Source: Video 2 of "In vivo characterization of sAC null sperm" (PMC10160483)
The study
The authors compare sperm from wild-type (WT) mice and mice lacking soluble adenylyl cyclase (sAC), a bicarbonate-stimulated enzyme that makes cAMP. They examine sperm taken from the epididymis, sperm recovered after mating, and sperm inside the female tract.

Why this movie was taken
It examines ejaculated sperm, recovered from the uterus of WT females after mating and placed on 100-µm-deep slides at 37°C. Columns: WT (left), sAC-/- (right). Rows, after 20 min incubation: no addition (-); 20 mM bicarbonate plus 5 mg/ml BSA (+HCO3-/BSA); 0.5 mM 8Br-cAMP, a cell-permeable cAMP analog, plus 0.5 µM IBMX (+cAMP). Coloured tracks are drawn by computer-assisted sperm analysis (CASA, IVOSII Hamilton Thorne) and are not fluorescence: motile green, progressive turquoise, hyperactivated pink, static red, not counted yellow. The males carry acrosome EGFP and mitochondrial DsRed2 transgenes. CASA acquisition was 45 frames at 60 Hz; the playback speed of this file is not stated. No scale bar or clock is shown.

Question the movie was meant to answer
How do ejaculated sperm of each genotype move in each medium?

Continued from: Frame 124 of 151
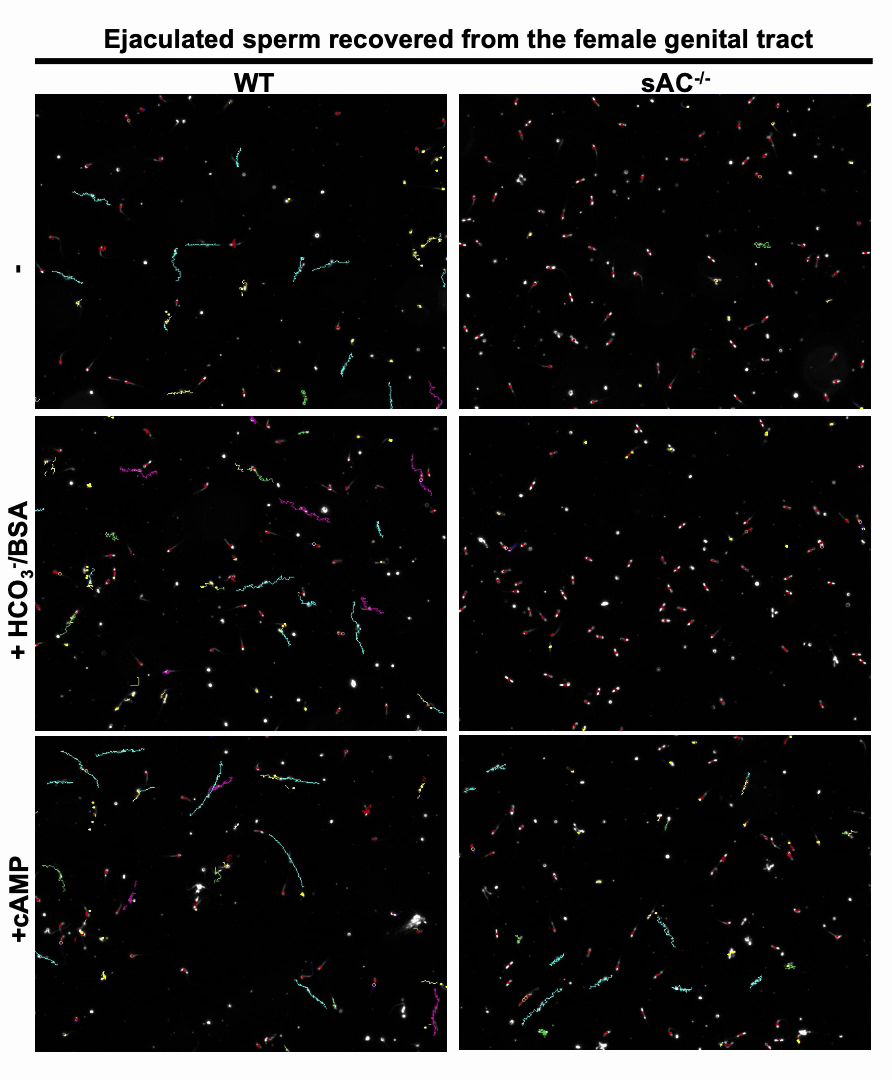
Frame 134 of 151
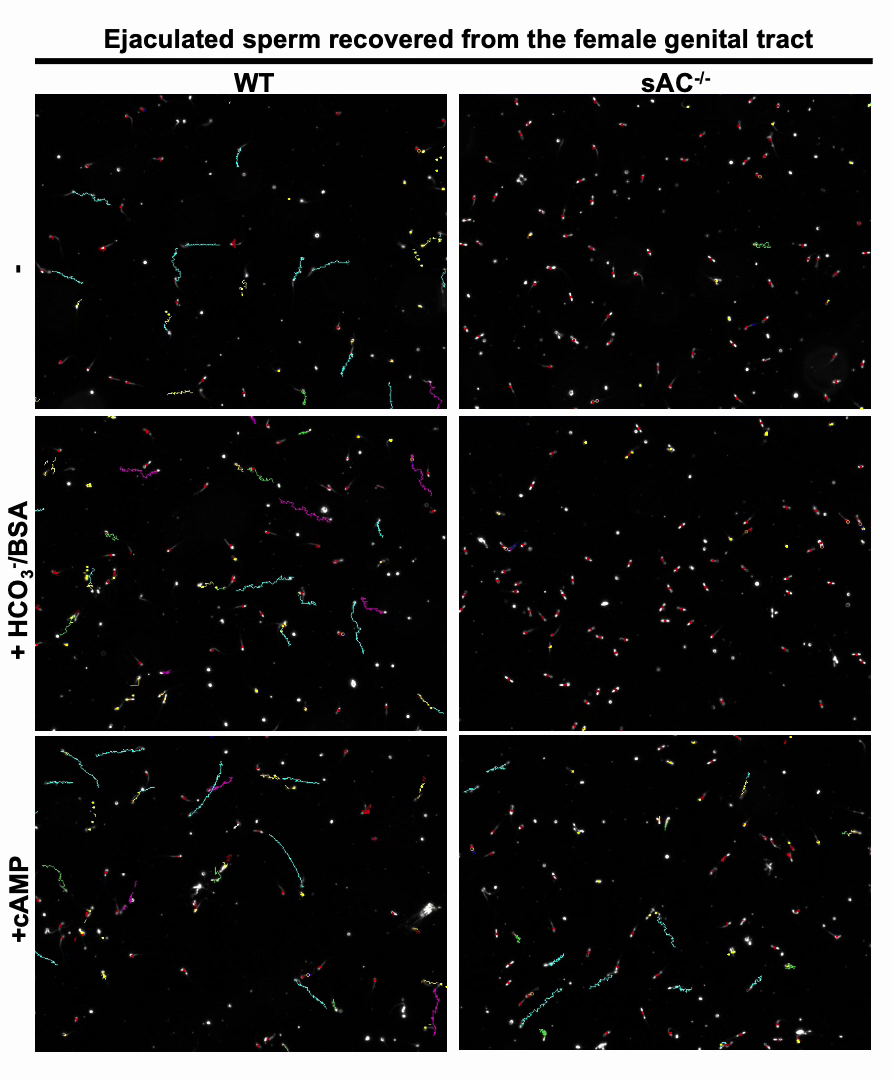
The agglutinated WT sperm under cAMP gain about another body length as their fan gathers into a compact block with a trailing flagellar bundle. This is 22 frames after the restart, matching frames 65, 88 and 111, so it is a replay rather than another test of coordination.

Following the two static neighbours helps judge whether the group's flow moves them. The closer one swings rearward and in toward the group's path as the tails draw past it, while the farther one turns but hardly travels. Backward flow from the tails and inflow from the side, both weakening with distance, fit this difference, but the closer cell's own beating, or contact with the tails, remains possible.

The late-entering WT cell again travels only slightly farther than the group over this interval.

Under cAMP, the adjoining pair of null sperm draws its two heads slightly closer without travelling. sAC-null sperm in bicarbonate/BSA still make no clear headway, and the one motile cell without additions completes its short zigzag.

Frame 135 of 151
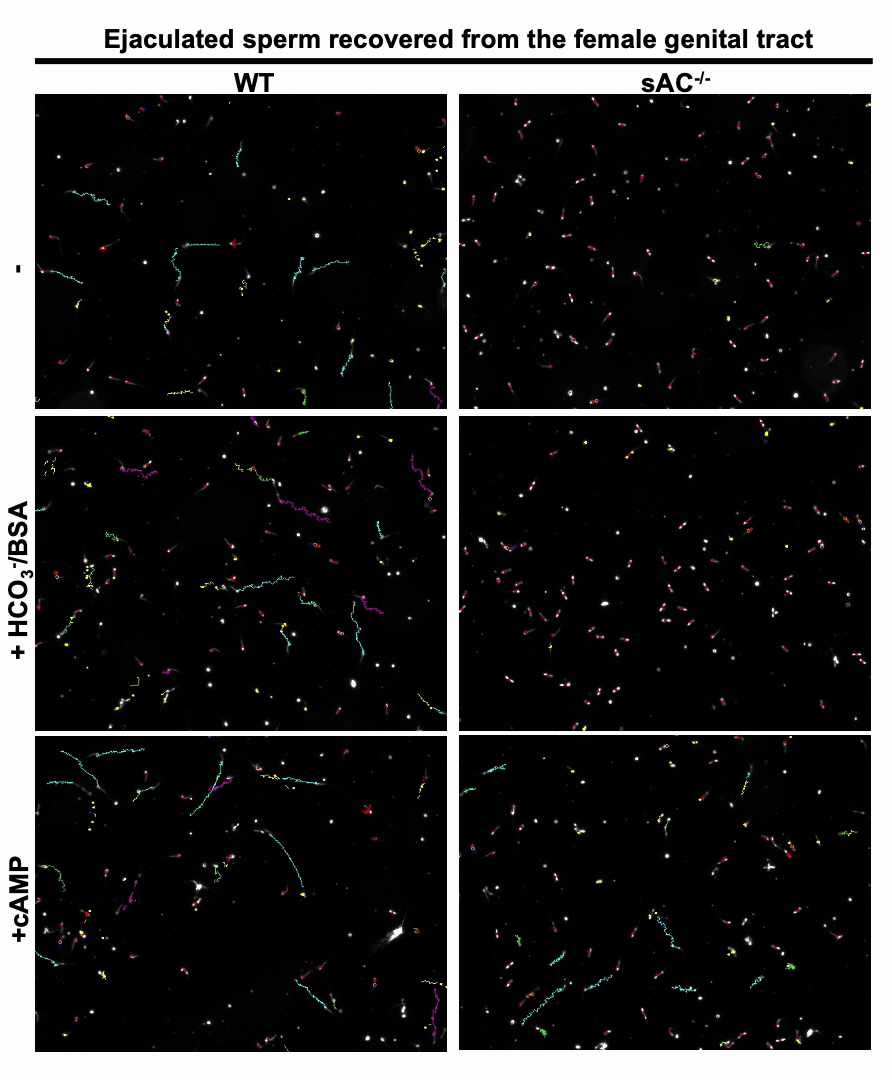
The agglutinated WT sperm under cAMP return in one step to their spindle, with one flagellum slanting ahead. This comes 23 frames after the last reset, so the clip has restarted and the group has not reversed.

The reset separates net travel from wobble in the static neighbours. The closer one jumps a short way forward and away from the group's path, so its net displacement during the clip was small and partly sideways, toward that path. Flow from the group's tails or the cell's own weak thrust could produce this. The farther one mainly changes outline near its original place.

All three null fields restart at the same step. Under cAMP, progressive null sperm and a small clump jump back along their paths, whereas the adjoining pair, with two heads and two separate tails, moves very little. sAC-null sperm in bicarbonate/BSA show almost no displacement; without additions, only the one zigzagging cell jumps back.

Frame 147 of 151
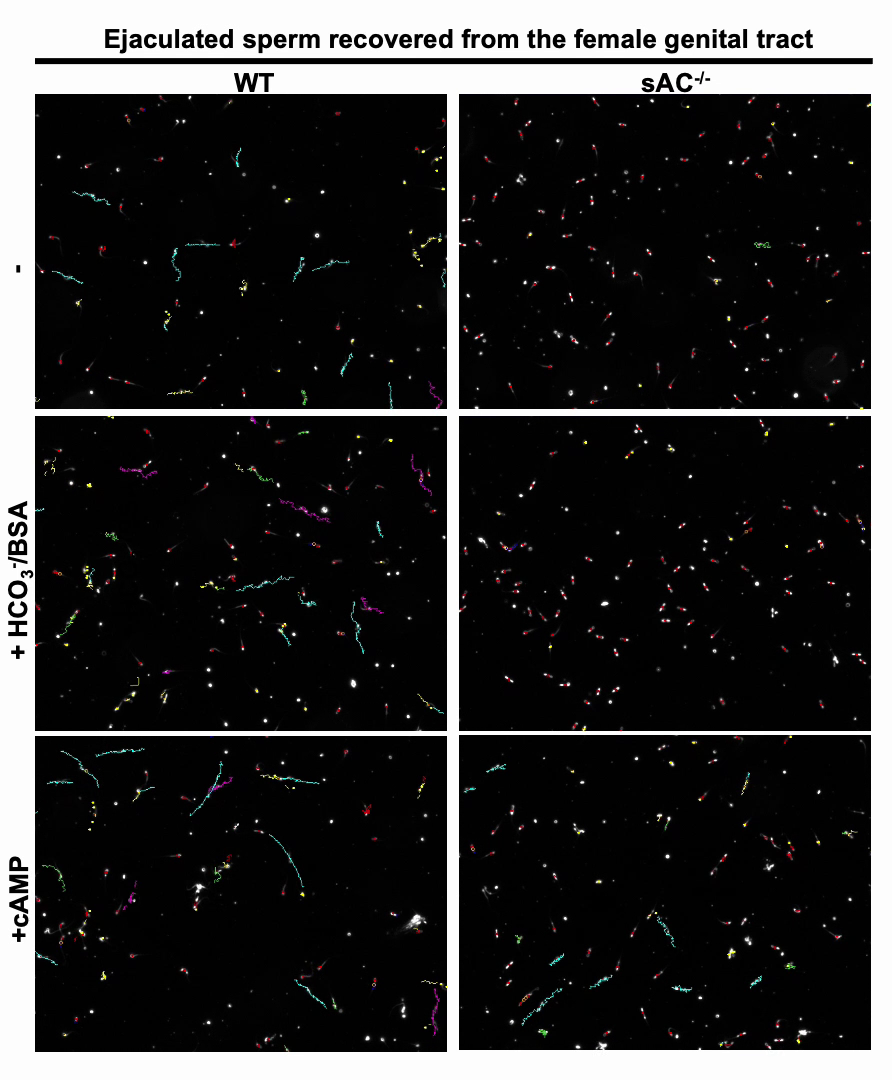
The agglutinated WT sperm under cAMP gain a little over one body length without an obvious stall, as their spindle opens into a fan with a shorter trailing bundle. This is 12 frames after the restart, so it replays frames 55, 78, 101 and 124 and adds no new evidence about coordination.

Neither static neighbour moves clearly rearward in this half of the clip, so the closer cell's rearward and inward shift comes later, as the tails pass. That timing suits flow from the flagella, though the cell's own beating could also explain it.

Under cAMP, the adjoining pair of null sperm barely shifts. Other null sperm advance along progressive tracks, and the small null clump gains more than half its length, direct evidence that these motors respond downstream of sAC. sAC-null sperm in bicarbonate/BSA still make no clear headway, and without additions only one zigzagging cell does.

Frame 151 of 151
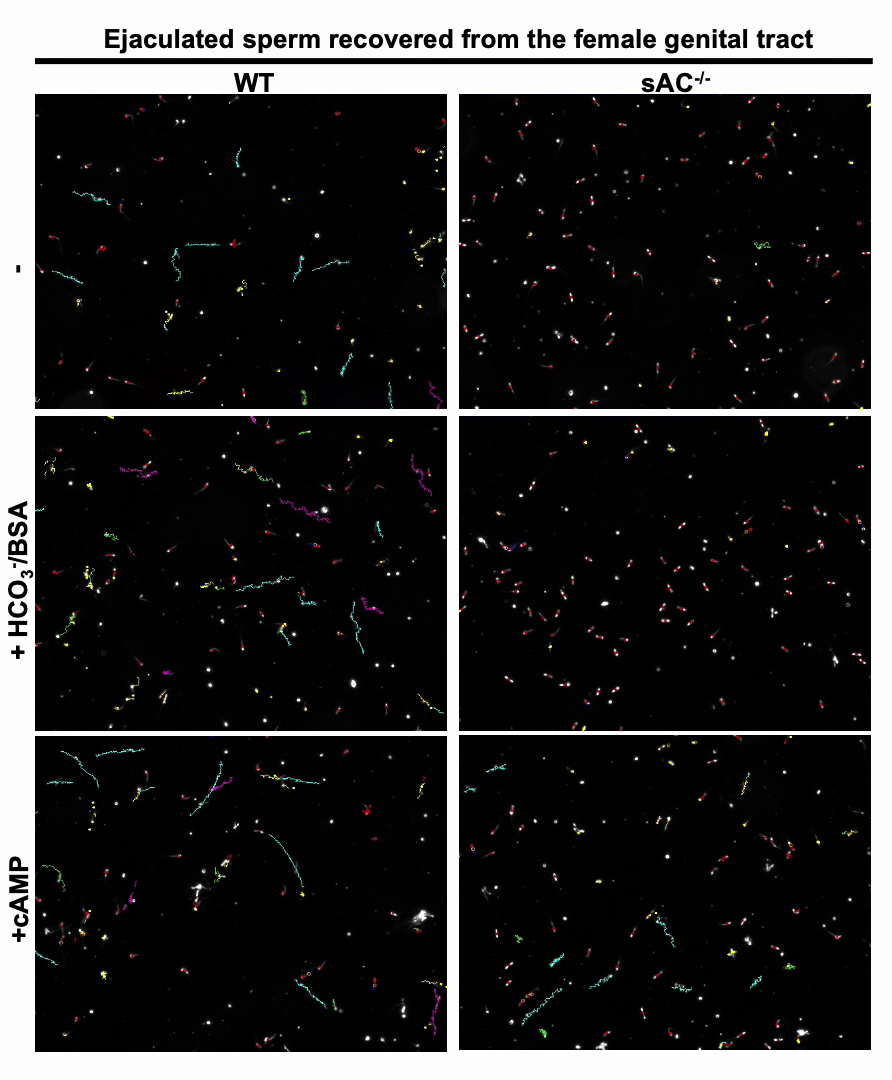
The agglutinated WT sperm under cAMP are still swimming as the movie ends, gaining less than half a body length in four frames. Their trailing bundle shortens while a slender projection extends ahead, so the flagella or attached cells are again changing arrangement without stopping travel. This is 16 frames after the restart, the same loop point as frame 13, so it is a replay. The late-entering WT cell moves inward from the field edge by a similar distance, so it has no clear speed advantage over the group.

sAC-null sperm in bicarbonate/BSA make no clear headway, and without additions one zigzagging cell is the only clear mover. Taken together, the tracks suggest that mating and added bicarbonate do not replace sAC for motility, whereas a cAMP analog with IBMX does restore progression: about nine progressive tracks lie in each cAMP field, though the null paths are mostly about half as long and none is classed hyperactivated. Their motors therefore probably work downstream of the missing signal. Many cells stay static in both genotypes, so one field cannot show how complete rescue is, nor whether those sperm could fertilise.

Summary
Sperm swim by dynein-driven flagellar bending. Bicarbonate normally stimulates sAC to make cAMP, which activates protein kinase A and the beat. The 151 frames repeat short clips, restarting every 23 frames (within a frame or so of 20, 43, 66, 89, 112 and 135, depending on the field), so they show roughly 0.75 s of behaviour per condition, not change over time.

Without additions, some WT sperm progressed and many stayed static. With bicarbonate/BSA, more WT cells zigzagged on hyperactivated tracks (about six, against one without additions); under cAMP, about nine made progressive paths and about three were hyperactivated. sAC-null sperm stayed almost all static without additions, where one cell zigzagged a short way, and with bicarbonate/BSA. Under the cAMP analog and IBMX about nine null sperm made progressive tracks, mostly about half as long as WT ones.

One agglutinated WT group under cAMP advanced about two body lengths per clip. Its spindle of cells (frame 112) opened into a fan about 12 frames later in the loop (frame 78), then gathered into a compact block by the clip's end (frame 42). Another WT clump changed shape without travelling. The cAMP-treated nulls show both behaviours on a smaller scale: one clump gained about its own length per clip and another rearranged in place.

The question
The movie answers the question partly. Ejaculated WT sperm swim without additions, hyperactivate more often with bicarbonate/BSA, and progress with some hyperactivation under cAMP. Ejaculated sAC-null sperm barely move without additions or with bicarbonate/BSA, whereas cAMP plus IBMX restores progression to a subset. In epididymal sperm, others report that null sperm without cAMP barely twitch, and that a higher dose (1 mM 8Br-cAMP with 0.5 mM IBMX) restores motility to the WT level in 30 min (PMC11855772).

The tracks, visible from frame 1, show this best; the resets, such as those at frames 89 and 112, confirm net travel in WT cells and cAMP-treated nulls and almost none in bicarbonate-treated nulls. Each condition is one field without replicates, so percentages and extent of rescue remain open. Thrust-free flagellar twitching cannot be excluded, and capacitation and fertility are untested.

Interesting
1. cAMP-treated ejaculated null sperm progress, but none is on a hyperactivated track, unlike WT under cAMP. This is unlikely to be a fixed limit of the genotype, because the companion movie of epididymal sperm shows several hyperactivated null tracks under the same treatment. Chance in one field, or a difference in ejaculated cells such as lower calcium entry, could explain it. Low confidence. Test: count classes in both sperm sources over dose and time, add bicarbonate/BSA, and image calcium.

2. Agglutinated WT sperm swim together at about 60% of the net pace of the fastest single cell, but nearly match a zigzagging one (compare frames 101 and 111). In deer mice, aggregates gain by swimming straighter, not faster, until large groups oppose themselves (PMC4123693). Out-of-step, partly opposing flagella would fit here. Moving clumps occur in both genotypes under cAMP. Confidence is high for group travel, low for the mechanism and any cAMP effect. Test: high-speed imaging with resolved heads, and clump counts in every medium and genotype.

3. Many sperm of both genotypes stay static under cAMP. They may be dead, stuck, or blocked downstream of cAMP, for example by low ATP. The static fraction is clear; its cause is unknown. Test: viability staining, ATP and protein kinase A substrate phosphorylation in individual cells, and non-stick slides.

